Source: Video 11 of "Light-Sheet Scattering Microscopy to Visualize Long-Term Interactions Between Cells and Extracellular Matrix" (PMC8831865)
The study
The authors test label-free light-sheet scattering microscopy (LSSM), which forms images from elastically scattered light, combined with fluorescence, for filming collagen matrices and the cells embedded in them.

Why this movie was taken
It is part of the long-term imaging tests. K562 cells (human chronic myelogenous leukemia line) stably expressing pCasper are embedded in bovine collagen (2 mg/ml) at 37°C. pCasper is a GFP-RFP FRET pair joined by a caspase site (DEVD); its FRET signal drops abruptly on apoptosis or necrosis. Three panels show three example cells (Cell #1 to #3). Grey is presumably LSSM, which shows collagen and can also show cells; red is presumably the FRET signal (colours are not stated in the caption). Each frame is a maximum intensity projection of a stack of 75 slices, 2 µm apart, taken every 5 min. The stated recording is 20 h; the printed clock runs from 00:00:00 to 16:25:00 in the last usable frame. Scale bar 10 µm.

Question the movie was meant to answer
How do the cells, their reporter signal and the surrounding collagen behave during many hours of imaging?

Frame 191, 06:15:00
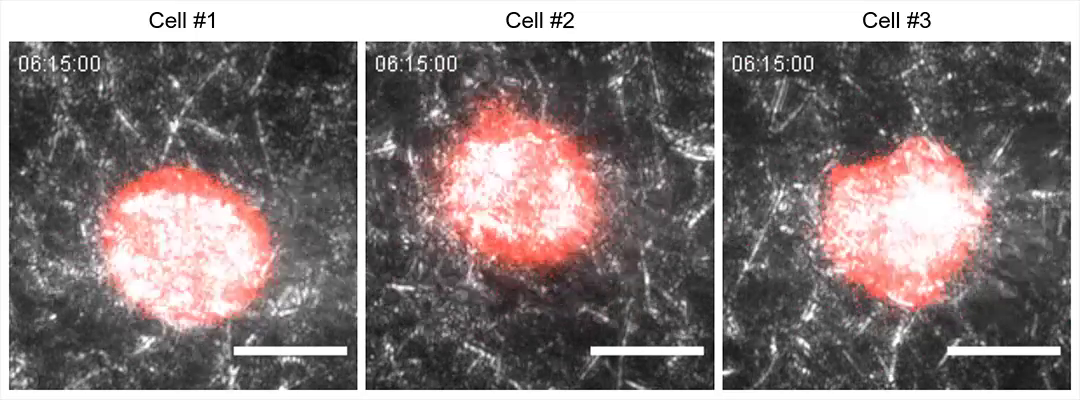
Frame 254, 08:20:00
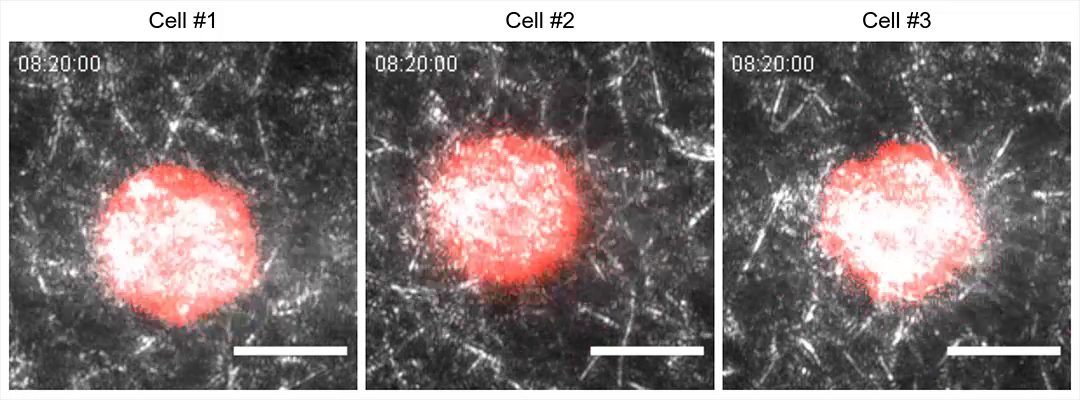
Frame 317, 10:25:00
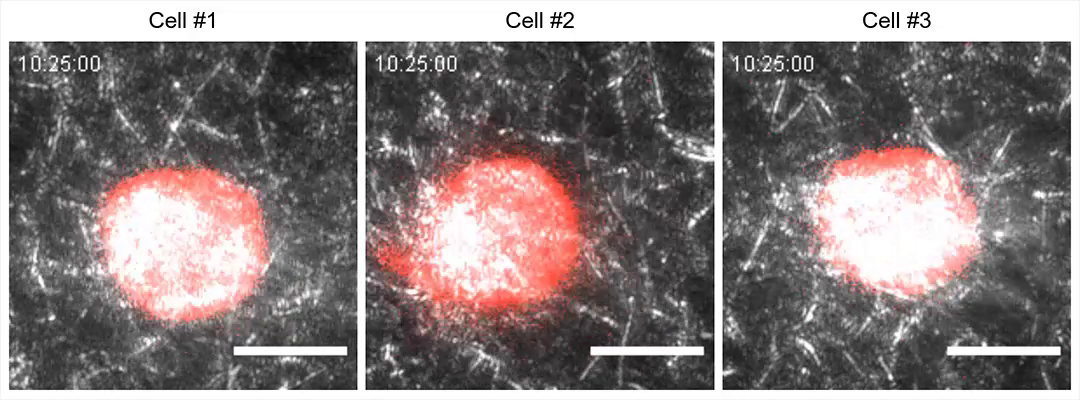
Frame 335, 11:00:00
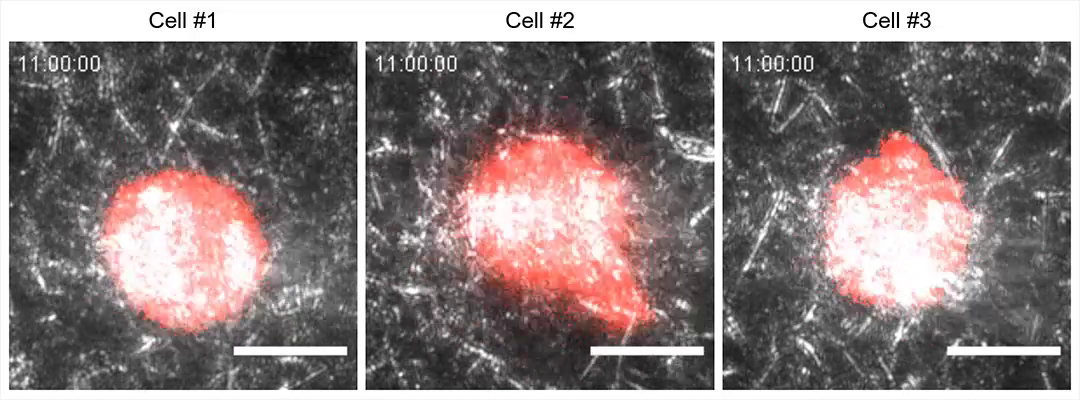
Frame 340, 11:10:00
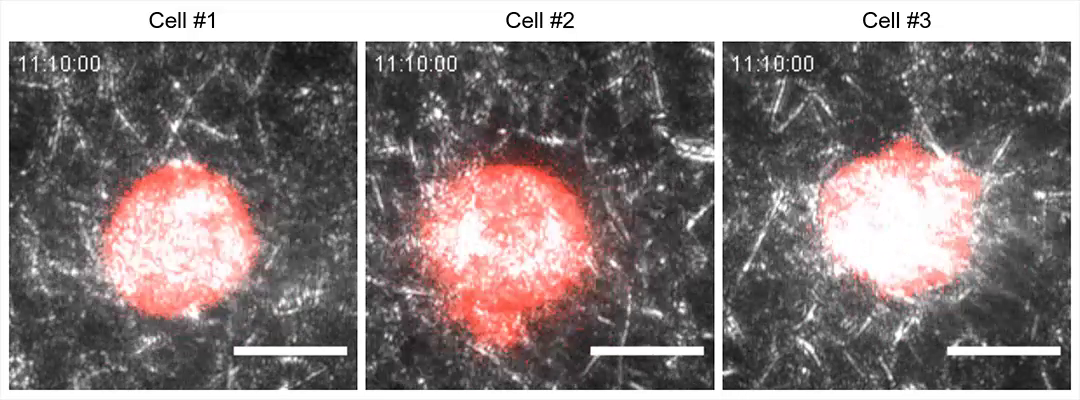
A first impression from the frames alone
Cell #2 appears to return to the same gel exits hours apart. Seen in the sheets: on one side of the cell, an arm or point leaves at nearly the same position in the gel at 06:00, 12:25, 13:50, 14:30 and 15:00. A neighbouring oblique exit is used at 04:40, 11:00 and 15:20. The opposite side is used at 06:15-06:30, 08:25, 15:25 and 16:05. The notes describe reuse over about half an hour and no overall preferred direction, but exits can recur in gel coordinates without one direction dominating. Inference: the gel may hold lasting openings that pressure-driven protrusions rediscover after the cell has rounded up and its organelles have been rearranged. That would be spatial memory stored in the matrix and not in cell polarity. The contact sheets are only a subset and the arms are many, so chance recurrence is a serious alternative.

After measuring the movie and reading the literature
Cell's returns to gel exits match chance
One leukaemia cell in a collagen gel pushes out short-lived arms in all directions for many hours, and arms leaving through the same spot hours apart are no more common than if each arm had picked its direction at random, although occasional reuse cannot be excluded.

The first reader proposed that a leukaemia cell held in collagen returns to the same exits in the gel hours apart, so that the matrix stores a memory of where to push. Only one of the three filmed cells makes enough long arms to test this, and in that cell returns did not exceed chance. Depth could not be tested, because the movie is a projection.

The arms are real. Cell #2 makes about 135 protrusions longer than 1.5 µm in 16 hours, some almost 7 µm long. The distant gel hardly moves, so positions can be compared across the recording. The five lower 'exits' spread over 43 degrees; only the three oblique arms, 04:40, 11:00 and 15:20, agree closely.

Among arms at least 35 minutes apart, 0.081 of pairs leave within 15 degrees, against 0.083 for random angles. Positions in the gel give the same answer, and gel coordinates do no better than cell coordinates. Sets of three bases within 1 µm, hours apart like the oblique arms, number 16 where chance gives 25; among the longest arms, 2 against 0.7, not significant. The test finds planted exits in 81-97% of simulations when 30% of arms use five sites, but in 41-67% when 20% do. A strong matrix memory is therefore unlikely in this cell, and a weak one is not excluded.

Some measurements lean the other way. Arm tips fall together more than after 45-degree jitter, though not more than after full rotation. Fine outline features of cell #2 recur between four-hour blocks, equally in gel and cell coordinates. Brief reuse at 5-30 minutes is weak and inconsistent.

Cells #1 and #3 show recurring small bumps. Angles taken from the other cells reproduce this clustering for cell #3 and nearly so for cell #1, which points to a shared imaging or segmentation bias; by default samples were lit from one side. Red-only outlines still agree within each cell, so real pinning there is unsettled.

None of the three other movies opened shows a comparable K562 cell. The paper says only that K562 cells made protrusions and deformed the matrix, and Figure 4C shows two stills per cell. Lasting channels opened by cycling protrusions are already known in plastic hydrogels (PMC6175826).

What is seen: many undirected arms, with repeats at chance level in one cell. What is untested: pores, depth, pressure. Chance is the best reading, about 85% likely; matrix memory is not supported.

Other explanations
1. Lasting openings in the gel. For: tight oblique trio, tip excess over jitter, >3 µm trios leaning high. Against: bases at chance in angle and position, no gel-over-body advantage, no dark exits. Strong form excluded in projection; below about 20% of arms not excluded. About 7%.
2. Fixed polarity of the cell. Against: flat directions, no body-frame recurrence. About 2%.
3. Brief reuse over 5-30 min. Weak and not consistent (p 0.03-0.12); not the hours-long claim.
4. Lasting sites in cells #1 and #3. For: clustered bumps against random angles (p<0.01), red-only outlines correlate within each cell (0.54-0.62), which speaks against pure white glare. Against: R-mask outlines are shared across cells (r=0.72-0.85); angles drawn from the other cells give as much clustering for cell #3 (p=0.66 and 0.19), borderline for cell #1 (p=0.05); requiring reporter red weakens it for >1.5 µm bumps in cell #3 and for cell #1, but not for cell #3's >1 µm bumps (p=0.007). Cross-cell comparison was mixed: p=0.014 and 0.28. By default samples were lit from one side, so left-right scatter bias is plausible (inference). Some pinning remains possible.
5. Projection can create false coincidences or blur true 3D recurrence; untestable here.

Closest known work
PMC6175826 (opened at selected passages), the nearest: MDA-MB-231 cells in plastic hydrogels cycle protrusions that open lasting channels for later migration; densification persists after arms retract. Same: a matrix trace left by earlier arms. Differs: adherent carcinoma cells, invadopodia, alginate-based gel. What is left as new here: nothing positive, only a null for one K562 cell.
PMC4589685 (opened at selected passages): HT-1080 cells keep protrusion orientation over 12 h in 1 mg/ml collagen. Same: protrusion direction followed for hours. Differs: elongated migrating cells, axis memory not gel sites.
PMC8831865 (source, opened): K562 protrusions reported; T cells use channels.
PMC12716403 (search abstract only): microchannel networks built by cancer cells.
PMC5635002 (search abstract only): collagen gels irreversibly remodelled by traction.

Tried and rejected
Gel drift: <=2 px. Square-kernel bias: repeated with disk kernels, cell #2 unchanged. Display repeats: reduced to 198 time points. Edge clipping: 16 tips removed; tip signal stays marginal against jitter (p 0.02, 0.025, 0.2 at 2 µm), absent against rotation. Lasting outline memory: 4-h block correlations of 0.5-0.8 are largely matched by a profile shared across cells, but red-only outlines keep within-cell r of 0.54-0.62 without cross-cell agreement, so this is not settled. Named oblique trio as special: not rarer than chance. Arm-body coupling: the body sits 0.85 µm toward the arm (SE 0.10), a coupling that affects base position and is why nulls rotate each arm about its own body.

